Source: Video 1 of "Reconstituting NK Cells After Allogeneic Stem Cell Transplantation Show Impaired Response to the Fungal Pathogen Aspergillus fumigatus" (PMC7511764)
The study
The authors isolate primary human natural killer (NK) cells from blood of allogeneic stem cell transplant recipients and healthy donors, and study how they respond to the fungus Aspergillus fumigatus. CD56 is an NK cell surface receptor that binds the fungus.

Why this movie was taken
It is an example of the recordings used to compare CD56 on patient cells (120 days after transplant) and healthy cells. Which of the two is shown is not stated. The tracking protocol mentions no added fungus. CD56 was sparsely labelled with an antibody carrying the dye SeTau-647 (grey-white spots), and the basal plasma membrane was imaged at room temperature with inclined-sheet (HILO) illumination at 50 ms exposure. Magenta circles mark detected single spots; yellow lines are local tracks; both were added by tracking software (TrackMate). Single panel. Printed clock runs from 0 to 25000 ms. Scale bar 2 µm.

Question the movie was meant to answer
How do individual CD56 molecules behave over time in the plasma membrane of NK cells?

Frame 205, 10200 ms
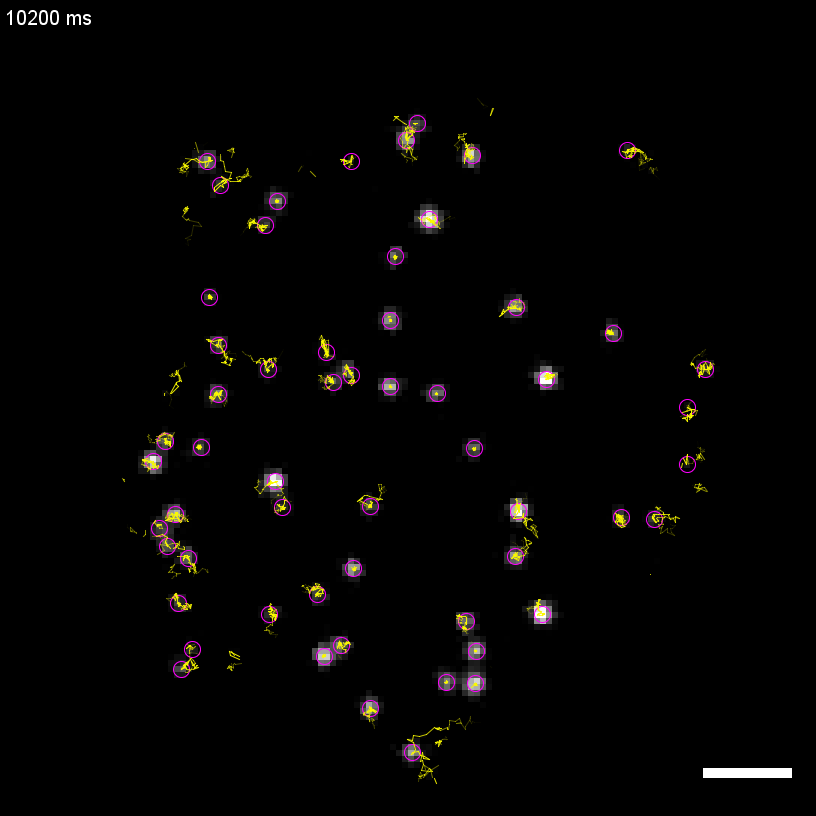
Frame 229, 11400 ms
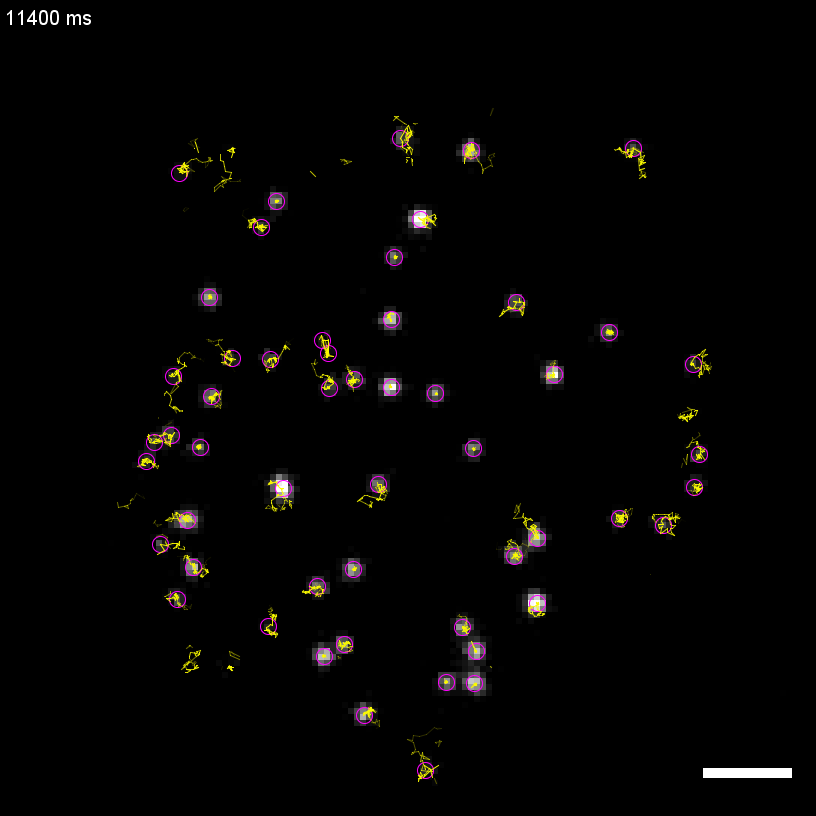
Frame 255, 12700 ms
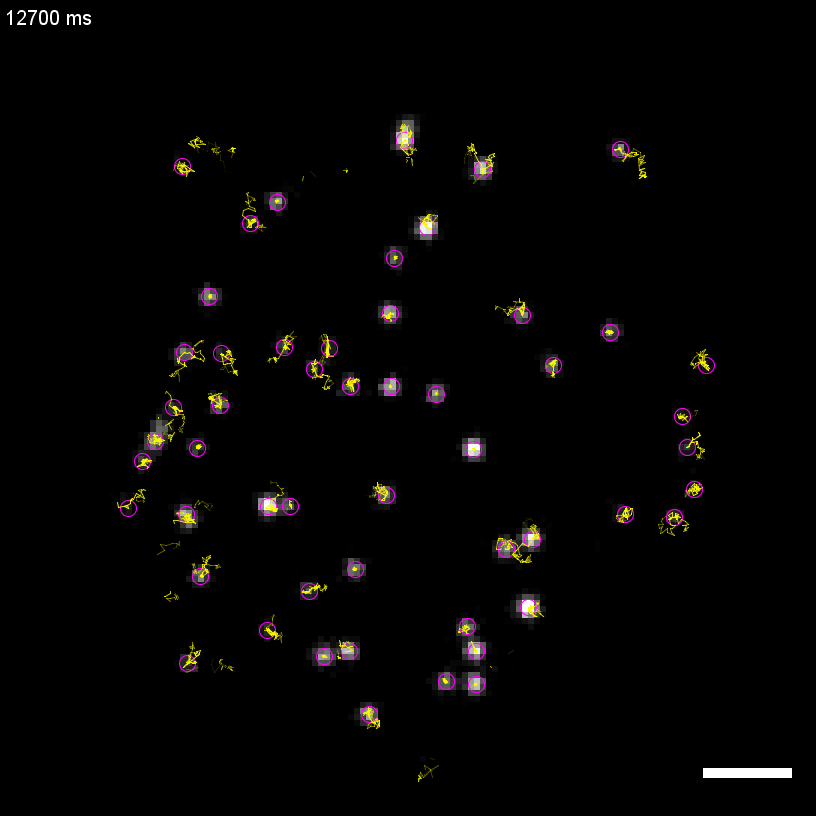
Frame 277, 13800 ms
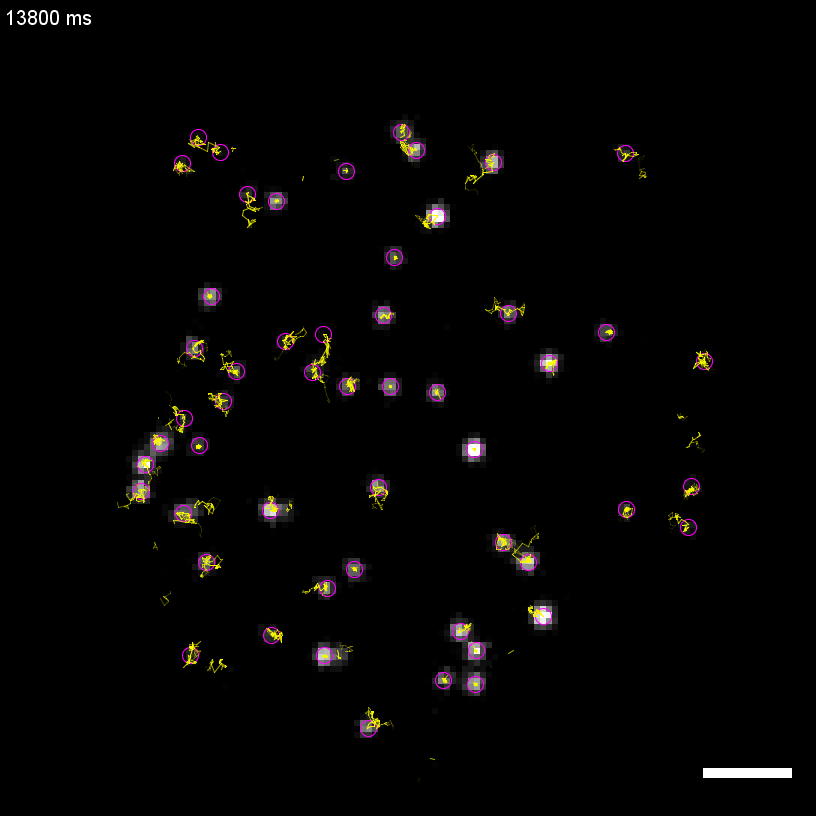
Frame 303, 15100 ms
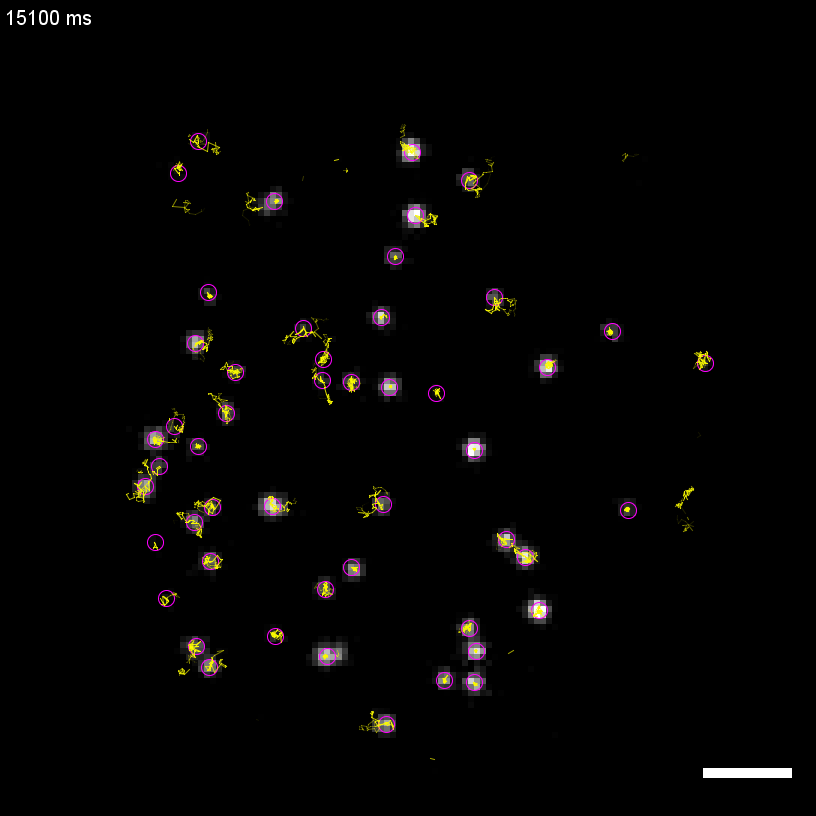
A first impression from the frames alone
Several CD56 molecules seem to share one narrow, elongated strip for about 9 s. From about 10000 to 19000 ms the tracks of two or three dim molecules in this area are drawn out along the same long axis of the cell (toward the upper margin). They lie on nearly the same line, about 1 to 1.5 µm long by eye, and molecules occupy it one after another and move both ways. Tracks elsewhere in the interior are mostly compact or irregular. The notes describe close pairs here but no common axis. A corridor between actin bundles, movement along a filament or a membrane fold could align them; the authors describe a companion recording with actin in which CD56 moves along filaments. Actin is not visible here, and random walks are often elongated over short times.

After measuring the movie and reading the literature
Apparent molecular corridor is two neighbouring dim spots
What looked like several CD56 molecules shuttling along one narrow strip is probably two dim, slowly moving spots about 0.37 µm apart, whose positions are joined into one elongated track during tracking.

What could not be tested comes first: actin was not imaged in this movie, so a hidden filament under these molecules cannot be ruled out, and the finding rests on one strip in one cell.

The first reader saw several CD56 molecules sharing a narrow strip for about 9 s and suggested an actin corridor or membrane fold. I recovered the drawn circles in all 501 frames and relinked them. A narrow elongated cloud is there, but it is about 0.55 µm long, not 1 to 1.5 µm. The longer line comes from stringing on three other molecules that lie to the side or run on another axis. Tested with independent 0.25 s steps, none of these three, nor the later strip track, differs from isotropic motion; 2 of 36 mobile tracks do at p<0.01, one being the strip track 113.

Inside the strip, two circles are present at once in 32 of 187 frames with a detection, near the same two places about 0.37 µm apart. Before frame 196 there was a single spot, never doubled in 120 frames. Two molecules roaming one corridor should have sorted positions that correlate at about 0.5; the observed value is 0.07, unlikely under all nine corridor settings tried (P 0.001 to 0.004). Two compact spots describe the positions better than a uniform strip in 98% of block resamples. Pixel light, independent of the tracks, is present at both sites in 27 of 44 frames.

Several measurements do not help this reading or go against it. The elongation itself fits both two linked fixed spots and one molecule in a noisy corridor. The scatter at each place excludes a long corridor but not one of 0.45 µm. The light at the two sites rises and falls together (0.49), which independent emitters would not do unless their images overlap. Track 113 dwells rather than switching at random, some positions lie between the sites, and the upper spot later moves off. So the spots are slow, not fixed.

I conclude that this is probably two neighbouring dim CD56 spots whose positions are joined by linking. The spots and their co-occurrence are seen; the identity swaps in TrackMate are inferred, because I relinked the circles myself.

The authors report CD56 along actin in Video 2, where I found only a weak alignment of steps. Fig. 9 contains ensemble values from other software and is not tested here. PMC5500227 gives the known form of actin confinement. I score the strip as an artefact of low interest.

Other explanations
1. Two molecules sharing a short (0.45-0.6 µm) corridor or filament, about 9%. The sorted positions should correlate at 0.49-0.58; observed 0.07 (P 0.001-0.004 for all nine length and noise settings; consecutive frames are not fully independent). Their scatter excludes a 26 px corridor but not a 20 px one. Decisive test, simultaneous actin, cannot be run on this movie.
2. One molecule hopping between two sites, about 5%. Against: 32 of 187 double frames; light at the two sites is not anticorrelated (+0.49).
3. Static fold or other elongated structure, about 4%. No membrane or actin image; light above the lower site rises only from about frame 185.
4. Drift, vibration or camera axis: rejected.
5. Ordinary elongation of random walks: enough for tracks 20, 46, 85 and 142, not for 113. No shared axis among neighbours without the strip: coherence -0.12, p 0.68, 19 pairs, a small sample.

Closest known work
Nearest: PMC7511764 (passages read): same cells and label, CD56 moving along visible actin in Video 2; differs, as actin is not imaged here and no strip is described. PMC7021797 (passages read): SeTau-647 CD56 tracking in 293T cells; no corridor in the passages read. PMC5500227 (passages read): cortical actin confines potassium channels in compartments; the known form of the corridor idea, with actin imaged. PMC3667770 (passages read): nearest-neighbour linking fails when spots are close relative to their steps; the general kind of error, not this case. Nothing is left as new biology.

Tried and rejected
First ring detector missed thin dim rings; replaced and checked by overlay. The overlapping-step null made tracks 85 and 46 look anisotropic; not upheld with non-overlapping steps, which also have less power (37-39 steps). Simulation of a check had too low a threshold. The point simulation of a check (ratio 3.0) used detection rates I chose, so it is replaced by the image scan of a check. The a check corridor comparison had no localisation noise and one length; repeated with nine settings, where the scatter argument weakened and the correlation argument held. Video 2 control failed once on the alpha channel, rerun.

